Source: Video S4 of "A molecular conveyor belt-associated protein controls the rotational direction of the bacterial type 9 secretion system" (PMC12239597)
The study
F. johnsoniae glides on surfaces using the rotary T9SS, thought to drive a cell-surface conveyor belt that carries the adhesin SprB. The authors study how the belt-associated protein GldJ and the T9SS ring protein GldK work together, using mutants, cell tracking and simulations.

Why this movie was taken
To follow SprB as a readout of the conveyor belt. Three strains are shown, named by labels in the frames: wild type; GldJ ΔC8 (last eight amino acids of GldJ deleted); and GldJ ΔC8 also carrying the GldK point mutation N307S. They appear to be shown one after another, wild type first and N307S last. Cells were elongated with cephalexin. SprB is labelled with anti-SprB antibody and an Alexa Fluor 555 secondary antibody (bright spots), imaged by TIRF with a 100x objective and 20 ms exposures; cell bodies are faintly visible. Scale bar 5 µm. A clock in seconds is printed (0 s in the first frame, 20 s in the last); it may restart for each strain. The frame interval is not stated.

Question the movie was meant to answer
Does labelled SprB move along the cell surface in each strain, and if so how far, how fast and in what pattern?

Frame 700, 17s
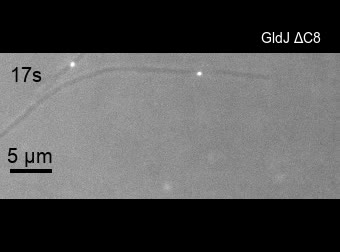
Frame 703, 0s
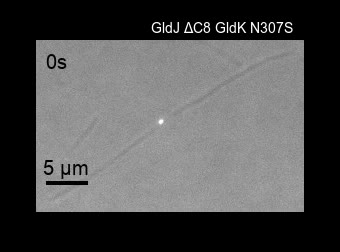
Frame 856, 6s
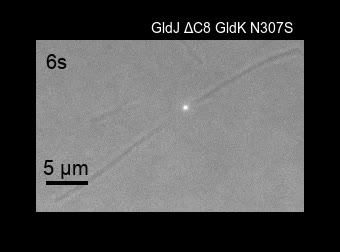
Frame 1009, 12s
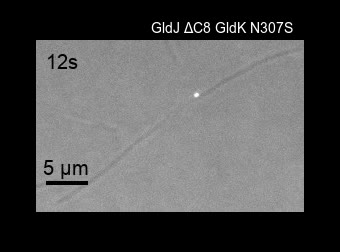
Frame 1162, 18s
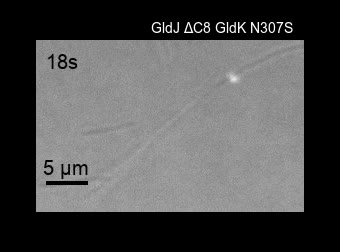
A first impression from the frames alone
Double-mutant SprB winds on a tight pitch that seems to hold as its speed falls. The cluster reaches one flank near 2.5 s, the same flank again near 7.5 s, and again around 16 s. The first cycle takes about 5 s at just under 0.5 µm/s along the cell, and the second about 8-9 s at about 0.3 µm/s. Both give roughly 2-2.5 µm of surface travel per turn, against about 4 µm in the early wild-type run. Winding that follows distance travelled rather than time is expected of a fixed helical track and is harder to get from random rolling. Inference: N307S with the shortened GldJ may lay down or select a tighter track as well as run it more slowly.

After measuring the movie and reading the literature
Mutant adhesin winds along cell about every 2 µm
In the one elongated mutant cell filmed, a labelled surface adhesin wound around the cell about once per 1.9-2.8 µm of cell surface while two successive turns took about 5 and then 8-9 seconds; this fits a helical track, but two turns of one spot cannot prove it or show that the mutation changed the track.

What cannot be shown comes first. Only one N307S cell carries SprB label, giving about two turns; there is no body marker, so filament roll is unmeasured, and the test of distance against time was inconclusive. Any effect of the mutation on the track is untested.

What is seen is that one bright SprB cluster winds round this filament. Its offset from the midline fitted in each frame swings between about +0.2/+0.5 and -0.5 µm, crossing at 3.4, 6.1, 8.6 and 14.2 s. Both crossings in one direction are blurred and both in the other sharp; spot width follows lateral velocity with r = -0.63, which no circular shift matched. The spot circles the cell rather than wobbling.

Turns take 5.2 and 8.1 s by crossings, or 4.7 and 8.9 s by flanks. On screen they cover 2.4 and 4.6 µm, which contradicts a constant pitch. The filament itself slid about 0.4 and 2.1 µm meanwhile. With that removed, turns are 1.9 and 2.0-2.2 µm by crossings, 2.0 and 2.5-2.8 µm by flanks, and surface speed falls from 0.42 to 0.29 µm/s. The reader's 2-2.5 µm is about right, but rests on one hand-read filament end.

Pitch thus changes 1.1-1.4 fold while period changes 1.6-1.9 fold, which favours a helical track. Three results weigh against it: half-turns are uneven (1.18, 0.73, 1.27 µm), corrected pitch rises with period, and a fixed-period wave fits nearly as well as a fixed-distance one (R2 0.66 against 0.69±0.10).

The one wild-type cell gives longer corrected turns, but from 3.0 µm (one crossing unclear) to 8.5 µm. Published gliding cells roll once per 6.1 µm, so roll may supply about a third of a turn here (inference). GldJ ΔC8 gives no usable turn, and the other movie opened has no SprB label.

Fig 3C of the source paper draws this kind of winding over a static outline; the sections I read report only track length and speed. Its colour bar spans 60 s against this clip's 20 s clock. The nearest paper I opened, PMC9870892, gives a wild-type apparent pitch of 4.55±1.1 µm and proposes multi-rail tracks. What remains new is one turn-length estimate in one suppressor cell.

Blurred crossings run in opposite directions in wild type (3 of 3) and suppressor (2 of 2), but mirroring and focal side are unknown. Ordinary helical travel is the best reading; a tighter mutant track is not demonstrated.

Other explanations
1. Filament roll adds to or subtracts from the SprB angle. For: the filament slides about 2 µm in turn 2 and gliding wild-type cells roll once per 6.1±1.1 µm, so about a third of a turn could be roll (inference). Against: roll at that rate cannot make a whole turn per 2 µm. Probability it materially changes the pitch 0.5; sole cause 0.1. Untested.
2. Time-locked turning or irregular rolling. For: a time sinusoid fits nearly as well (0.66); half-turn distances uneven. Against: successive periods 5.2 and 8.1 s; ordered focus pattern. Probability 0.2.
3. Cell-to-cell or lane-to-lane variation rather than genotype. For: wild-type estimates 3.0-8.5 µm in one cell; published apparent pitch 4.55±1.1 µm with multiple lanes proposed. Against: every N307S value (1.9-2.8 µm) lies below every wild-type value, though the lowest, 3.0 µm with an unclear crossing, is close to 2.8. Probability 0.5 as the reason for the strain difference.
4. Tracking artefact or drift. Against: a swing of about ±0.45 µm against fit residuals of about 0.03-0.05 µm in most usable frames. Probability 0.03.

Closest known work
Nearest opened: PMC9870892 (passages): wild-type apparent SprB pitch 4.55±1.1 µm (N=22), body roll 6.1±1.1 µm per turn, filamentous cells, SprB changing speed in transit, multi-rail structure containing GldJ. Same: helical winding and speed change. Left as new: only a body-corrected turn length of 1.9-2.8 µm for one GldJ ΔC8 GldK N307S cell.
PMC8986121 (passages): helicoidal SprB motion; no pitch in passages returned.
PMC9127263 (passages) and PMC13104615 (passages): reviews of spiral SprB motion and GldJ tracks; no mutant pitch in passages returned.
PMC3704026 (Nakane 2013) and PMC5018149 (Shrivastava 2016): tried, not openly readable.

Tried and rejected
Screen travel as the pitch measure: the filament slides. Kymograph for body translation: too little texture. Midline fits before 2 s and after 17.4 s: unreliable. Sinusoid fits as proof of a distance lock: inconclusive once end-reading error was included. GldJ ΔC8 as a pitch control: no usable turn. Wild-type crossing at 3.5 s: unclear, reported but not relied on. Handedness: consistent but unverifiable. The search covered only the open collection, and the two founding SprB-track papers could not be read.

